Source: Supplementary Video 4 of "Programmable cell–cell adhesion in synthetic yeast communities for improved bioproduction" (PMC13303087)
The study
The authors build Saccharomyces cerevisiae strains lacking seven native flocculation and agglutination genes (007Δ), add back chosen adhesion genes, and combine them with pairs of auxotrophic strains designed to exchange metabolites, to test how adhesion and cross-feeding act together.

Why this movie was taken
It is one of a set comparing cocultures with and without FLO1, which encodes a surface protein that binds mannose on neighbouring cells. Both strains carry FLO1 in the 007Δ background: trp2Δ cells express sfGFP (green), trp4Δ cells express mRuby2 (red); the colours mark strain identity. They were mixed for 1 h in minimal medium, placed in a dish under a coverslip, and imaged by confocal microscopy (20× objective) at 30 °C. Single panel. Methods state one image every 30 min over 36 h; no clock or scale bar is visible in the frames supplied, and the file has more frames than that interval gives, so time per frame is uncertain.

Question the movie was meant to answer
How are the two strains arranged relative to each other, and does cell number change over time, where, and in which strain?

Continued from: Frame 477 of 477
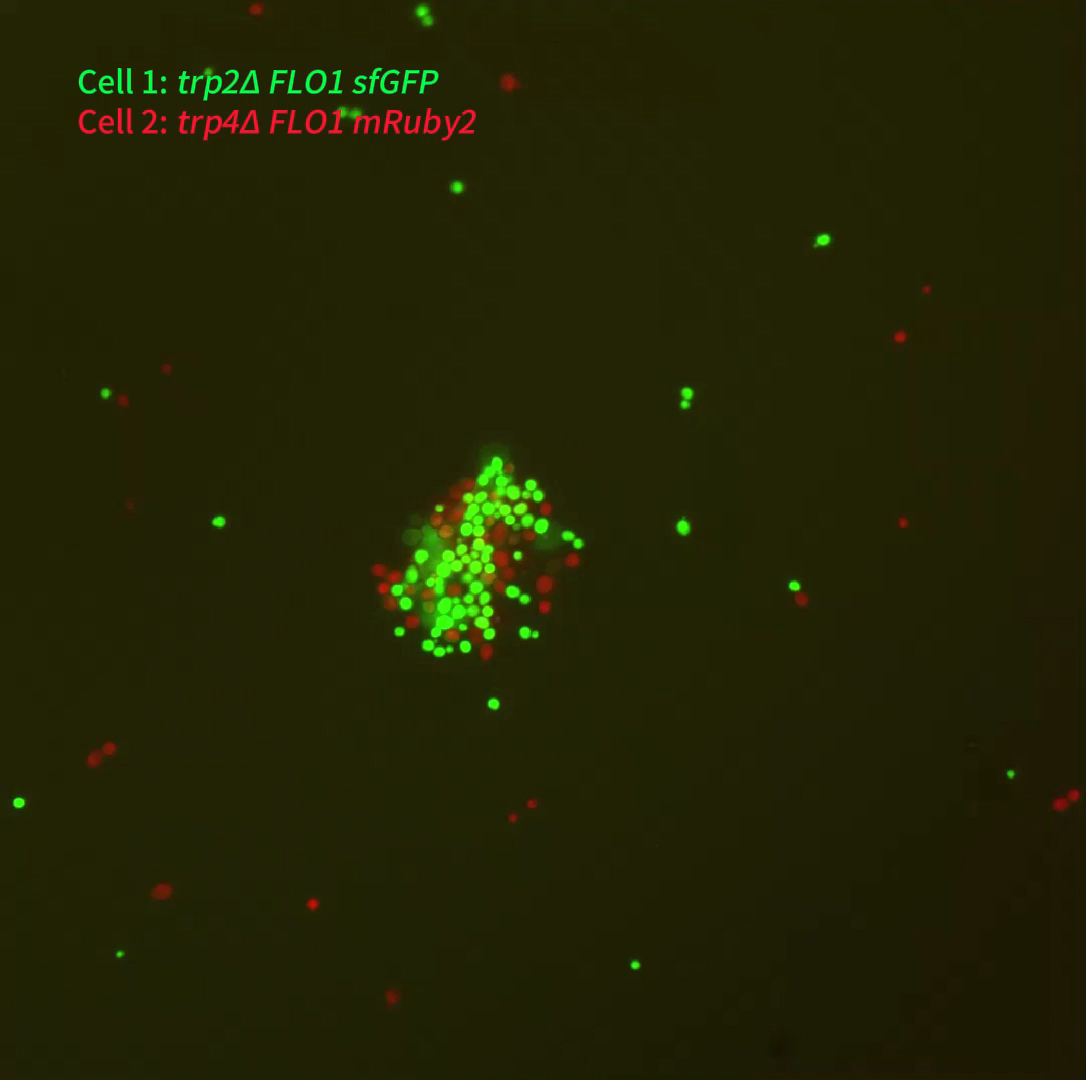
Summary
Neither strain can make tryptophan alone. trp4Δ cells can make anthranilate, and trp2Δ cells can probably convert what leaks out to tryptophan. Flo1 binds the mannan on both strains' walls, so the starting floc is mixed. The file holds 73 distinct images, which fits 36 h at half-hourly imaging. The early stillness is a held first image, and the final frame loops back to the start.

Within the first 2 h (frame 63) trp2Δ cells bud, with or without a visible partner. By frame 189 (about 12.5 h) they form a packed core and broad halo, while trp4Δ cells show no clear division. Until about frame 313 (22.5 h) the growing core buries some trp4Δ cells and displaces others.

From about frame 339 (25 h), loose trp2Δ cells are mostly redistributed, probably by weak flow, while the core and anchored groups stay put. Anchored groups outside the floc add few or no cells but their cells enlarge and brighten. Meanwhile a few trp4Δ cells shrink and lose mRuby2 suddenly, probably dying. By frame 474 trp2Δ dominates. Flo1 kept a cohesive core but did not produce visible two-way growth.

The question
The strains start interspersed in one floc, with scattered singles and pairs outside (frame 1). Cell number then rises strongly, visibly only in trp2Δ: first in and around the floc, and more modestly in distant groups (frames 63–189). The sfGFP-covered area grows about 7-fold by 12 h, 15-fold by 22 h and 19-fold by 36 h; the last part includes cell swelling. trp4Δ cells persist in gaps, at the core margin or alone, increasingly hidden or outnumbered, and some are lost.

The movie answers arrangement and strain clearly, but number only partly: the core is saturated and overlapping, cells leave the field, and hidden trp4Δ divisions cannot be excluded. In the companion movie without FLO1, scattered trp2Δ cells go from about 10 to 25 while trp4Δ cells again do not multiply and some fade. That fits better trp2Δ growth with a floc, but that field starts with no floc and far fewer cells, so adhesion cannot be separated from density.

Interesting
1. Lone trp2Δ cells divide repeatedly, whereas lone trp4Δ cells do not form colonies. Exchange may run mainly one way, through diffusible anthranilate; disrupting TRP4 is enough to make yeast accumulate it (PMC7860014). In the companion movie of FLO1 cells without trp deletions, mRuby2 cells multiply, so the marker is not the obstacle. The asymmetry is clear; the cause is moderately likely, with stored tryptophan a possible early contributor. Test trp2Δ FLO1 alone, measure anthranilate and tryptophan in the medium, and add tryptophan to rescue trp4Δ.

2. Single trp4Δ cells collapse at different times (about 17, 26.5 and 34 h) while an attached partner can stay intact. Starvation may kill cells singly, according to age or reserves. The sudden shrinkage is clear, death only probable. Add a membrane-permeability dye and late tryptophan rescue.

3. Anchored trp2Δ cells stop dividing yet keep enlarging: isolated cells end about a fifth wider than at 16 h. Supply may support growth in size but not division. Moderately sure, since brightness rises too. Follow volume in bright field with a bud-neck marker.

4. Thick trp2Δ clumps travel intact while thin arcs and strings break up (frames 381–417). Cohesion may depend on the number of Flo1 bonds per cell, or on uneven Flo1 levels. Tentative. Apply controlled shear with tagged Flo1, adding mannose or removing calcium.

